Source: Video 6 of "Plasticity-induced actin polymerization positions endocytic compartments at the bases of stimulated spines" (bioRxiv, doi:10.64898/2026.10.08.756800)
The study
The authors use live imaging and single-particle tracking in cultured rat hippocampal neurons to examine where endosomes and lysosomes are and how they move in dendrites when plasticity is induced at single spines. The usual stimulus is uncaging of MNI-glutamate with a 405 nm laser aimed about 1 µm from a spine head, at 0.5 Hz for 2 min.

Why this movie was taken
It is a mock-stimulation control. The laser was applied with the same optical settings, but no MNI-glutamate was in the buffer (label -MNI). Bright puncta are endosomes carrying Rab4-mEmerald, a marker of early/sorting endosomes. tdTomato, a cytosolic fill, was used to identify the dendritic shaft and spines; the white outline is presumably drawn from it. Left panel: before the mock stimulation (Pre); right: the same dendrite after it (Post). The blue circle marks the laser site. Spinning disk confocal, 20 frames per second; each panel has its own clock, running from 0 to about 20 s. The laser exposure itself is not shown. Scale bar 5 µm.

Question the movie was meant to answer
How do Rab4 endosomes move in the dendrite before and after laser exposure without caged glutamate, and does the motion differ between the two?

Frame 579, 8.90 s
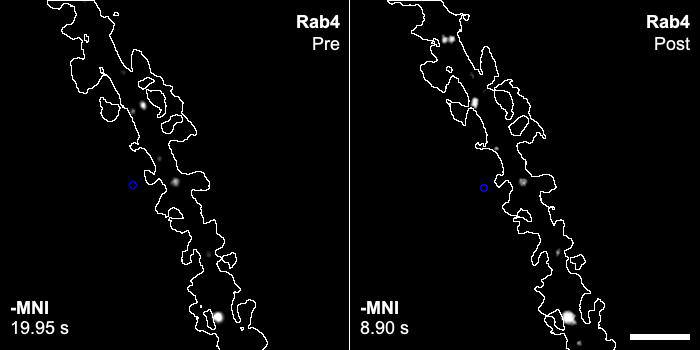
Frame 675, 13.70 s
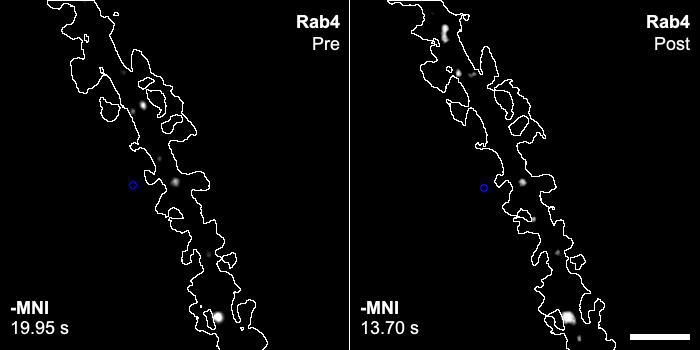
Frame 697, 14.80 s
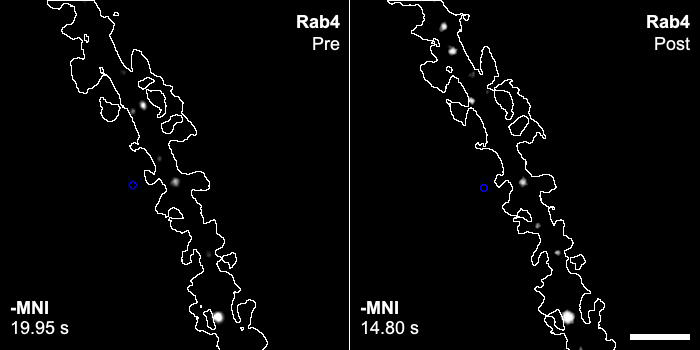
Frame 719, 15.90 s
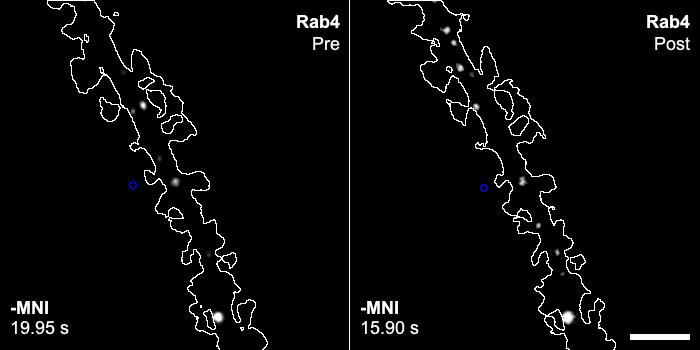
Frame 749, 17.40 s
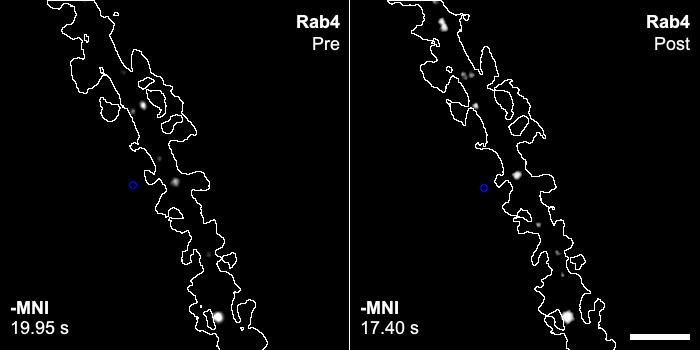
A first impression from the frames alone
Several Rab4 endosome visits stop or turn within roughly 1 µm of one spot on the shaft edge. Seen: the leader halts here at about 7.9 s and overlaps another endosome here at 8.9 s. An endosome running back down pauses here at about 11.3 s. A launched endosome slows and parks here from about 14.8 to 17.4 s, and after going farther down it runs back to this place by 19.9 s. A dim endosome was parked within about 1 µm of it in Pre. The spot lies at the edge of the outline where a spine joins. Established: actin patches at spine bases can stall dendritic organelles. Inference: this is a stop or switch site set by the dendrite's architecture (actin patch, microtubule end or ER contact), shared by successive endosomes and independent of stimulation. The notes treat these stops one at a time.

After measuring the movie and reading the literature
One shuttling endosome makes all three edge stops
In one unstimulated dendrite, three halts that looked like several endosomes stopping at one spot were made by a single endosome running back and forth and halting at three slightly different places, while the endosome it overlapped slowed but passed through.

What cannot be tested comes first: actin, microtubule ends and ER were not imaged in this dendrite, so no cause can be assigned. The question left is whether successive Rab4 endosomes stop at one spot on the laser-side edge.

The stops are real, but 3 of 3 bright Post stops belong to one endosome. It shuttles along the laser-side lane, halts at 8.90 µm along the shaft (7.8-9.3 s), 8.40 µm (11.3-12.7 s) and 9.34 µm (15.1-17.6 s), creeps to 10.8 µm, turns, and is still running at the end. The reader's "leader", "endosome running back down" and "launched endosome" are the same object. Its track has one missed frame, and apart from the overlap no other bright spot comes within 0.84 µm. The halts are distinguishable, 0.5 µm from neighbour to neighbour and 0.9 µm end to end. The edge is simply its lane.

At 8.9 s a second endosome comes up from below, slows, and leaves upward, while the parked one is at the same pixel before and after. The two are equally bright, so an exchange cannot be strictly excluded.

Is the place special? Of 19 trajectories in both panels, three stop within 8.4-9.4 µm; two other windows hold four, and random shifting reaches four in 84% of draws. Two results lean the other way. Endosomes stop on 5 of 12 entries here against 44 of 206 elsewhere, a twofold difference that is not significant (p=0.15). A dim Pre endosome and a dim Post endosome also stop or turn here, and both the crossing endosome and the bright Pre runner slow nearby. The scan finds planted sites reliably only above about six sharing endosomes. So a weak site is possible, but these visitors lie 0.6-1.2 µm to the side, which argues against a patch confined to the edge.

Three other Rab4 movies show no clear repeat, with too few runners to count as a negative. The source paper shows what appears to be this dendrite in Fig S3B, with active trajectories through the spot in Post, and says transport persists without MNI. I found no pause map in the text read or in Figs 1-3, S2, S3 and S8.

Nearest known: lysosomes pausing at actin patches in dendrites. Opposing motors alone give pauses and reversals.

Verdict, for this one dendrite: ordinary back-and-forth motion of one endosome. A shared architectural stop site is not supported, nor excluded. Minutes of recording with F-actin or EB3 would decide.

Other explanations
1) A local trap (actin patch, microtubule end or ER contact), about 20%. For: 5/12 entries stop; dim Pre and dim Post endosomes also stop there; the crossing endosome slowed over s 10.7-9.3; the bright Pre runner slowed to about 1 µm/s at s 8.6-8.8; the shuttler crept over 9.3-10.8 at 17.5-19 s; actin patches at spine bases stall lysosomes. Against: stops are 0.5-0.9 µm apart and lanes differ by 0.6-1.2 µm; the crossing and bright Pre endosomes did not halt; the shuttler crossed upward at about 3-4.5 µm/s at the end; no significant excess. The hotspot scan is weak: a site shared by 6 of 19 endosomes is found in 70% of runs, by 4 of 19 in 15%, so a small trap is not excluded.
2) Identity swap at 8.9 s (mover stays, parked one leaves), about 5-10%; then two endosomes would share the three stops. Against: the remaining spot is at the identical pixel position and the leaver keeps the mover's direction. Brightness cannot decide.
3) Contact or crowding between the two, about 5%: the mover slowed on approach and the parked one left the same way about 0.3 s after being passed. One event.
4) Drift, outline or frozen-frame artefact: rejected.

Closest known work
Nearest: PMC6669925 (van Bommel 2019, opened in passages). Lysosomes and kinesin-driven peroxisomes in hippocampal dendrites frequently pause at actin patches, often at spine bases, with a shifted-mask control. Same: dendritic organelles pausing along the shaft of hippocampal neurons. Differs: lysosomes, actin imaged, many cells. Left as new here: only that one Rab4 endosome does something similar, which is not a new finding.
PMC10662051 (D'Souza 2023, opened in passages): dynein plus kinesin on vesicles give runs, pauses and reversals without regulators; in vitro.
PMC7873188 (Gramlich 2021, opened in passages): axonal vesicles in C. elegans pause at microtubule ends; a site required at least 10 traversing and 5 pausing vesicles. This site has 12 entries in total and about 3 distinct stopping endosomes, so it falls short.
PMC3167862 (Rab5 endosome tracking): seen in search only. Goo 2017: known only as cited in the preprint and PMC6669925.

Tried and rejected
Frozen or spliced frames and drift. Identity swap at the crossing (unlikely, not excluded). Track continuity between stops (passes apart from the overlap). Pooled hotspot scan with planted sites: no excess, insensitive below about 6 sharing endosomes. Per-entry stop rate: raised about twofold at the site, p=0.15; jitter of nearly static spots inflates entries at s 10.4-12.4 (58 entries, 10 stops), so the comparison is rough. The bottom cluster (s>27 µm) was excluded as saturated. Event positions for the scan were read by hand from the kymograph, and some trajectories may be the same endosome counted twice.

